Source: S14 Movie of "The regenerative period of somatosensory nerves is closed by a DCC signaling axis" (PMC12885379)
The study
The authors use a laser to cut the central axons of dorsal root ganglion (DRG) sensory neurons, which run into the spinal cord, in living zebrafish larvae, and study what controls their regrowth and the working of the sensory circuit.

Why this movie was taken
It is an injured, vehicle-treated control in a calcium imaging test of the circuit. Axons of eight consecutive DRG (numbers 4-11) were cut at 3 days post fertilization; the larva was kept in DMSO only for 24 h, left to recover for 24 h, and filmed at 5 days. NeuroD:Gal4 drives UAS:GCaMP6s in DRG and spinal neurons (shown in grey, brighter when calcium rises). The field covers a DRG and about half of the spinal cord's depth (40 µm confocal stack). By the protocol, 23°C water is added just before frame 8 and later removed, and 4°C water is added just before frame 16 and stays. 24 frames, 5 s apart, clock 5 to 120 s. Open circles are the authors' marks: red, a DRG; other colours, spinal neurons. Scale bar 10 µm.

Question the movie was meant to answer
Do DRG and spinal neurons change in calcium signal when the water is changed, which cells, and when does each change?

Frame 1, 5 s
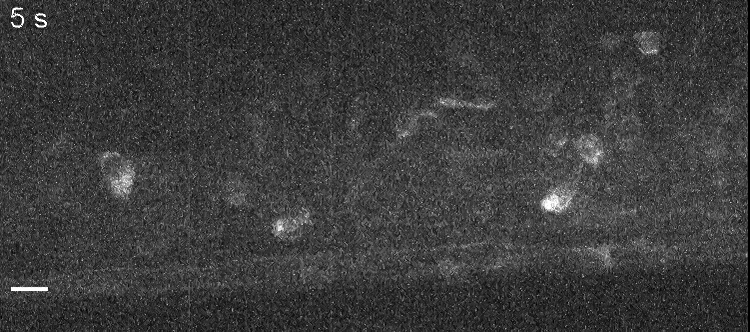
Each DRG neuron links skin to spinal cord: its peripheral axon detects touch or temperature, and its central axon enters the dorsal cord and excites spinal neurons, which pass the signal on toward motor and ascending pathways. When a neuron fires, voltage-gated channels admit calcium, which GCaMP6s reports over roughly a second or more, so 5 s sampling shows bouts of activity, not single spikes.

Here the central axons of eight neighbouring ganglia were cut two days ago. The cut targeted the central branch, so a DRG could probably still sense cold in the skin yet fail to recruit its spinal partners unless axons have regrown or input arrives from uncut ganglia or other sensory cells. The 23°C water tests for a response to water exchange itself, and the 4°C water adds the cold.

Before either stimulus, the circuit looks mostly quiet. A handful of scattered somata carry modest signal, one is clearly brighter, a short stretch of neurite is visible, and longitudinal processes are barely above noise. The brighter cell may be spontaneously active or simply express more GCaMP6s; one frame cannot tell. No cell is circled yet, so I can't securely identify the DRG, and its cut axon and any regrowth are not identifiable here.

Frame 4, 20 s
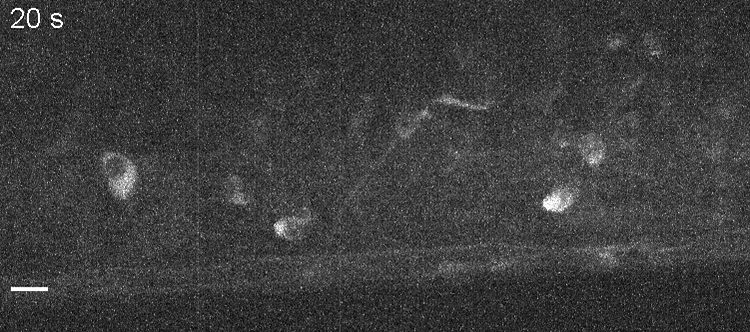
The circuit stays at rest through these 15 s, still before any water is added, so this is the baseline for judging later responses. The brightest soma holds nearly the same level in all four time points. GCaMP6s signal from a brief burst would normally fade within a few seconds, so steady brightness points to high reporter expression or a raised resting calcium level rather than a discrete bout, though continuous firing isn't excluded.

The large soma at the far end of the field from it has a dark centre and a brighter rim, as expected when GCaMP6s is kept out of the nucleus, which suggests an intact, unsaturated cell.

One dorsal soma dims gradually by 15–20 s. Its calcium may be falling, but a small drift out of the imaged depth would look the same. The neurite also shows a faint extension running obliquely toward the ventral side; whether it belongs to a DRG or a spinal neuron can't be told, and its appearance over seconds reflects detection, not regrowth.

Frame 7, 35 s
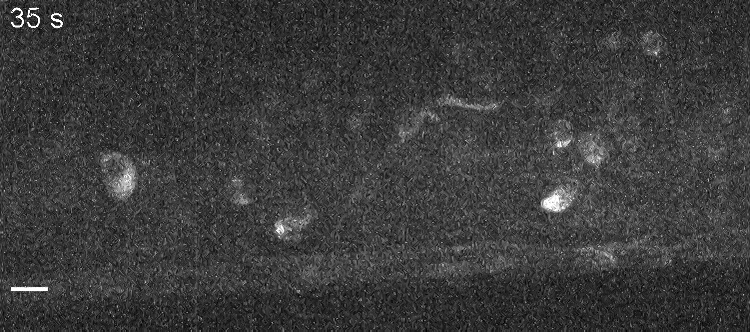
One small neuron probably becomes active at the end of the baseline: its calcium signal rises between 30 and 35 s. Until then only a faint speck marked its edge, but now its whole rounded soma stands out, brightest along its ventral side, just beside the dimmer soma dorsal to the brightest cell. Those two neighbours keep nearly the same position and level, which argues against a shift of the whole tissue in depth. A rise within 5 s suits a burst of firing admitting calcium, although a small local movement could also bring the cell into view.

By the protocol, the 23°C water comes only before the next frame, so this rise is probably spontaneous or driven by unseen input. If so, similar isolated rises later cannot automatically be credited to water or cold. The cell is uncircled, and its identity and link to the cut axons remain unknown.

The other somata stay near baseline, with no coordinated circuit response.

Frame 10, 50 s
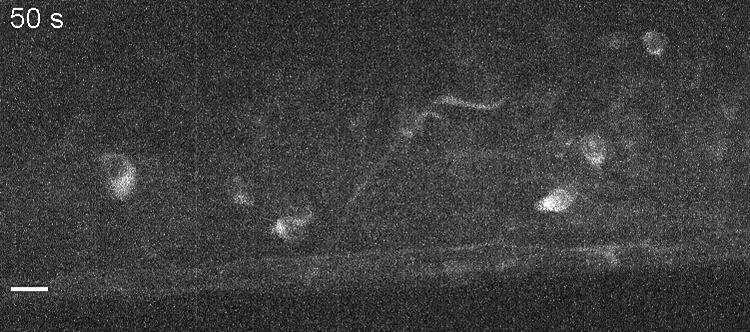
The circuit shows no coordinated calcium response to the 23°C water, which by the protocol arrives just before 40 s. The established somata and the longitudinal processes hold their baseline at 40, 45 and 50 s, so neither the flow of water nor its mild temperature recruits the circuit broadly. One exception is a very faint round cell in the dorsal cord, ventral to the most dorsal somata, which appears at 40 s and is gone by 45 s. Its rise is less than half that of the 35 s flash, so it may be a small burst at water arrival, spontaneous firing, or a cell briefly shifted into view.

The small neuron that lit up at 35 s is back to a faint speck by 40 s and stays there. Rise and fall within about 10 s, beside neighbours that barely change, fits a brief burst followed by calcium clearance, and strengthens the reading of spontaneous activity. Its fall coincides with water arrival, so a brief local movement remains possible.

The oblique neurite can be followed farther ventrally by 45–50 s. With the brightest soma's outline also altering slightly, a small shift in depth is likelier than calcium entry, and regrowth is far too slow to explain it.

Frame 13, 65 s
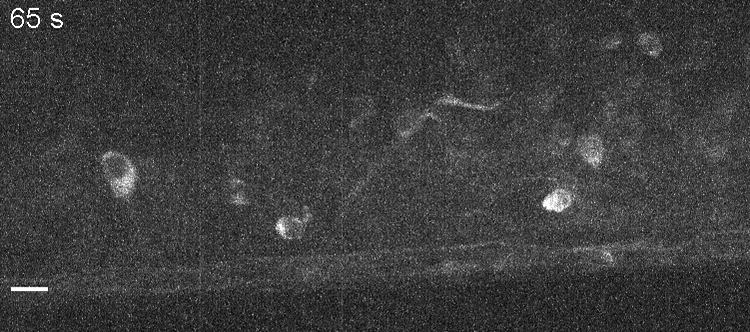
The circuit stays at rest through 65 s, with no soma showing a rise I would credit to calcium entry. The 23°C water is removed at some point between 40 and 80 s, but its exact time isn't given. If that falls here, water leaving recruits no more of the circuit than water arriving did.

What changes looks like tissue movement. The most dorsal soma is replaced by faint streaks at 55 s, then returns by 60–65 s at about its earlier brightness. Calcium clearance would dim the cell in place, so the larva probably moved slightly during the scan. Several somata also change outline: the large far soma now shows a fuller cytoplasmic rim around its dark nucleus, the ventral soma looks more ring-like, and the brightest becomes rounder, as if cut at a slightly different depth.

This supports the drift reading of that dorsal cell's early dimming. The small neuron from 35 s remains a faint speck, so its burst has not recurred.

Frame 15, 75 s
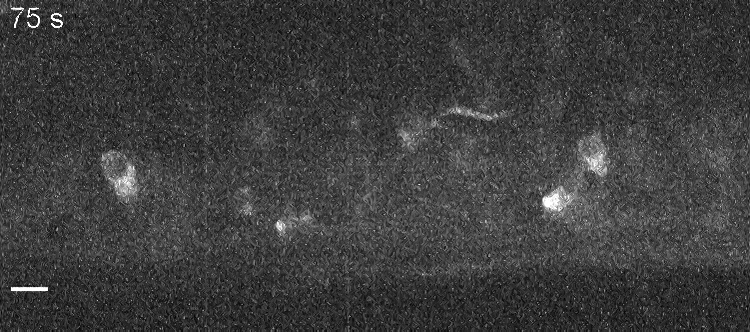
The circuit stays quiet through 70 s. At 75 s nearly every cell changes at once, in a pattern that fits a shift in depth better than a burst of firing. The longitudinal processes almost vanish, the most dorsal soma is lost, the ventral soma shrinks to a bright fragment and the oblique neurite loses its ventral stretch, while a blurred patch appears at its near end. Calcium would have to fall in some neurons and rise in others within 5 s while also altering their outlines.

The soma dorsal to the brightest cell looks larger and brighter along its ventral side, with a dim nuclear region. A small calcium rise is possible there, but a different cut through the cell would do the same.

By the protocol, cold water comes only before 80 s, so this is not a cold response. Withdrawal of the 23°C water may have moved the larva or changed the optics. The pre-cold baseline is therefore disturbed, and cells newly appearing at 80 s need caution.

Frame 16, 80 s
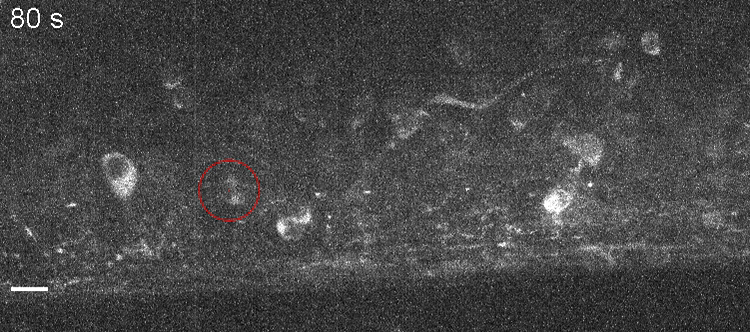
Cold now excites the circuit, and the clearest sign is in fine processes rather than cell bodies. Puncta and short segments light up across the ventral cord, with about three times their earlier contrast. The large somata are back within a micrometre of their places before the 75 s disturbance, so a shift in depth is a poor explanation for so many new puncta. They are probably axon varicosities and fine neurites admitting calcium, though whose they are can't be told. The neurite's dorsal extension is less secure, because that process still sits slightly displaced.

A few somata begin to rise as well. One beside the neurite's dorsal part, invisible before the cold, gains a faint ventral cap, and a faint pair appears in the dorsal cord toward the large far soma. No spinal neuron is circled.

The authors circle a DRG. Its faint, patchy soma has been visible since the start of the movie, and it is now only slightly brighter, partly because haze rises across the whole field. Its uncut peripheral axons may well be sensing cold, but this frame is weak evidence that the ganglion itself fires. The active fibres could instead carry input from uncut ganglia, sensory neurons within the cord, or the brain.

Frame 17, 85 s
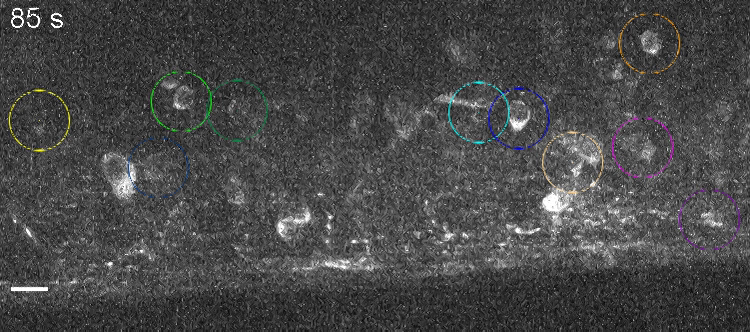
Spinal neurons now respond to cold in their cell bodies, about 5 s after the authors' DRG mark. Ten are circled. The clearest goes from a faint cap to a bright cytoplasmic rim around a dark nucleus, its rise about three times that at 80 s. It lies some 12 µm from the small neuron that flashed at 35 s, so it is a different cell, and it was silent before the cold. A second, in the dorsal cord toward the large far soma, forms a similar rim about half as strong. Most others rise less but stand out from unmarked tissue. The one overlapping the neurite and the patchy one dorsal to the brightest cell are least secure, because both places also changed at 75 s.

The ventral puncta reach about six times their pre-cold contrast, so fibres and somata strengthen together. Several of these somata had begun rising at 80 s, so recruitment builds up over two time points rather than strictly following the DRG.

In the study's uninjured companion larva, DRG and spinal somata peak together at the first cold time point. The later peak here fits weakened or slowed recruitment after the cut, though cold may reach each larva differently. Transmission is not abolished, but regrown or spared axons, uncut ganglia, sensory neurons in the cord and descending input remain possible routes. The DRG stays faint.

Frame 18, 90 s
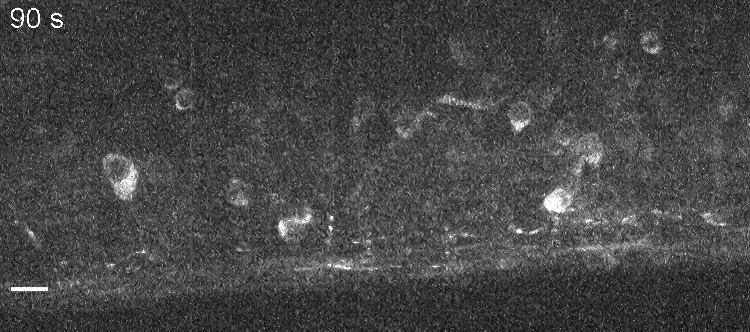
The cold-evoked activity has passed its peak by 90 s and begins to fade, although the 4°C water is still present. The clearest responder keeps about four fifths of its rise, as a bright ventral cap with a dimmer rim, and the second dorsal responder behaves alike. Weaker cells fall faster: the marked soma between the most dorsal one and the ventral tract loses more than half its rise, and the most dorsal one is reduced to a thinner, dimmer ring. The ventral puncta keep roughly three quarters of their peak contrast. No circles are drawn now. Because nearby uncircled somata stay bright, uniform signal loss doesn't explain this. A burst at cold onset, followed by adaptation and calcium clearance, is the likelier account.

Some depth change probably persists: the brightest soma looks larger with an unsaturated side and the oblique neurite is sharply resolved again, so part of the fading in the faintest cells may be loss from the plane. The last circled ventral spot now looks like a thin process rather than a rounded soma. The DRG stays about as faint as at 80 s, so which input drove the spinal cells remains open.

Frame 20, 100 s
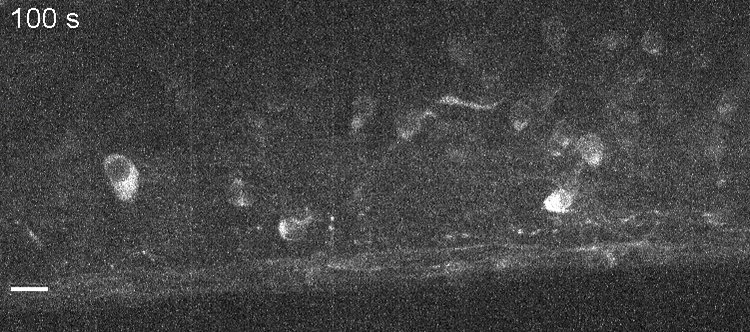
The spinal response to cold keeps winding down, with one weak late mark. The authors circle a single spinal neuron at 95 s, about 15 s after the first cold time point. It lies between the clearest responder and the soma dorsal to the brightest cell, and its place matches the small neuron that flashed at 35 s. It was probably active before any water arrived, and a faint speck of it has been visible for most of the movie. It now forms only a dim, incomplete rim that breaks into small patches by 100 s, weaker than its own earlier flash. Any calcium entry is slight, and with a history of spontaneous activity it is poor evidence for delayed cold drive, though slower recruitment through several synapses is possible.

The clearest responder's ventral cap dims at each step in the same place, as expected when firing stops and pumps clear calcium, and the second dorsal responder falls alongside it. Bright segments and puncta along the ventral tract fade too, to about half their peak contrast or less by 100 s, so axonal calcium is probably falling with the somatic signal.

One small dorsal soma vanishes while another, uncircled, sharpens, so some depth drift probably continues. No DRG is marked again, so continued cold produces no evident renewed sensory activity.

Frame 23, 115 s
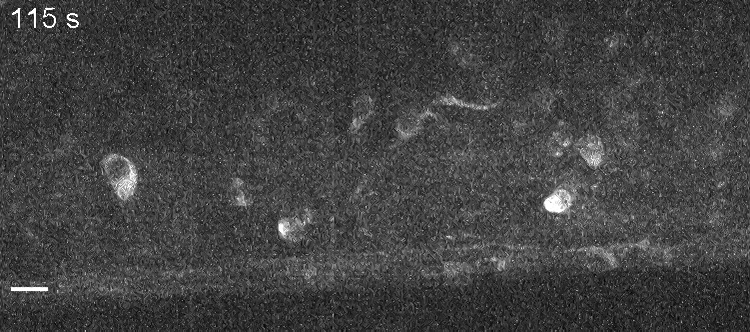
The spinal circuit settles back toward its pre-cold level while the 4°C water remains, so its cold response looks brief and is not sustained. The clearest responder completes its decline: the ventral cap left at 100 s weakens at 105 s, is a speck by 110 s and is almost lost by 115 s. That is roughly 25–30 s after its peak, longer than GCaMP6s decay after a single short burst, so firing probably tapered off or calcium was cleared slowly, perhaps because cold slows the pumps. The brightest soma and its dorsal neighbour stay visible throughout, which argues against general bleaching.

The late cell marked at 95 s persists as the same dim patches without a clear decay. A neuron that had fired once should dim by now, so this weakens the case that the mark reports a cold-evoked burst.

Puncta along the ventral tract fade mostly by 105–110 s. A short branch off the tract, already visible before the cold, stays bright beside them, so the plane still contains the tract and falling axonal calcium is the better explanation than drift.

No DRG or spinal neuron is newly marked, and I see no second response.

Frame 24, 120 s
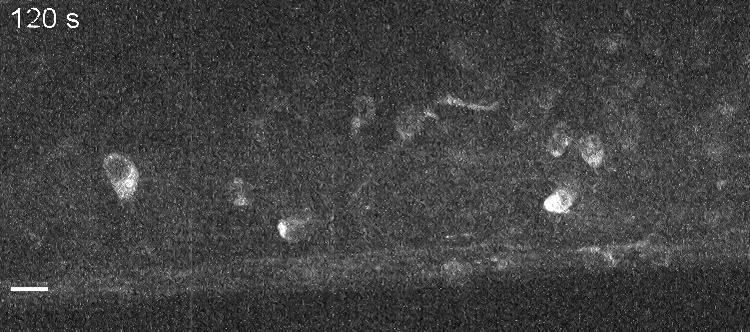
The spinal circuit ends the recording near rest, 40 s after the first cold time point, with no convincing second burst. One soma beside the brightest cell's dorsal neighbour, probably the neuron that flashed at 35 s and was marked at 95 s, changes from loose patches to a more complete rim around a dark nucleus. Slight calcium entry is possible, since this cell can probably fire without cold, but that neighbour also becomes more ring-like while the ventral soma loses part of its rim, so a different depth of cut through the cells may explain all three. The authors mark no cell.

Overall, this larva shows no circuit response to 23°C water. Cold then lights up ventral fibres at 80 s, with a faint, uncertain DRG signal, and fibres and spinal somata peak together at 85 s before fading although the cold stays. Adaptation of cold sensors or synaptic depression could end it. Some pathway still carries cold information to the cord two days after injury, but whether through regrown, spared or uncut axons cannot be told here.

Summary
DRG neurons detect temperature in the skin through peripheral axons and excite spinal neurons through central axons. Here the central axons of eight consecutive ganglia were cut two days earlier. GCaMP6s shows the circuit mostly quiet from 5 to 75 s, with several somata holding steady signal and one small neuron flashing at 35 s. The 23°C water, added before 40 s, evokes no coordinated response; one very faint dorsal cell appears at 40 s only. Tissue movement disturbs the baseline, especially at 55 and 75 s.

After cold water, puncta and short segments in the ventral cord brighten about threefold at 80 s and sixfold at 85 s, then fade in place, mostly by 110 s. The authors mark a DRG at 80 s and ten spinal neurons at 85 s. The clearest, silent before the cold, starts to rise at 80 s, peaks at 85 s and is almost lost by 115 s, although the cold stays. A late mark at 95 s probably falls on the neuron that flashed at 35 s. Some route therefore still carries cold information into the cord, but regrown, spared and uncut axons cannot be distinguished.

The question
Yes for the spinal circuit, weakly for the DRG. No DRG or spinal neuron responds convincingly to 23°C water (40–75 s). After 4°C water, ventral fibres and several spinal somata begin to rise at 80 s and peak at 85 s. Nearly all ten marked neurons rise more than unmarked tissue, most securely the two that form bright rims; the one overlapping the neurite and the patchy one dorsal to the brightest cell are least secure. The 95 s mark is doubtful. The DRG's faint soma is visible from the start and barely exceeds its baseline at 80 s.

The study's uninjured companion larva differs: its marked DRG brightens about fourfold and spinal somata peak with it at 80 s. The later, smaller response here fits weakened, less synchronous recruitment after injury, though it is one larva each, sampled every 5 s, and cold delivery may vary. In earlier work, 24 h after the same number of root injuries, vehicle-treated larvae also showed less cold-evoked spinal activity than larvae treated to regenerate (PMC6996490).

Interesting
1. Spinal activity fades while the cold persists, so the circuit may report cooling rather than steady cold. The uninjured larva's response also declines, so injury alone doesn't explain it. Sensory adaptation, synaptic depression or inhibition could, or the water may warm. Moderately sure. Test with graded cooling ramps, a bath thermometer and faster imaging, with inhibition blocked.

2. Ventral fibres light up clearly at 80 s, when somatic signals are only starting. They could be descending axons, local interneurons or sensory axons from uncut ganglia, any of which could bypass the cut. I am fairly sure the signal is calcium, because puncta fade in place beside stable structures and similar ones appear with cold in three companion larvae; their source is a guess. Test by labelling sensory and descending axons separately, and by severing the cord rostral to the field.

3. Spinal neurons respond more visibly than the marked DRG. Input may converge from uncut ganglia or Rohon-Beard cells (larval sensory neurons within the cord), or the injured ganglion may itself respond less to cold. Low confidence. Test by re-cutting this DRG's axon, ablating the other inputs in turn, and comparing DRG responses to cold in cut and uncut ganglia of one larva.

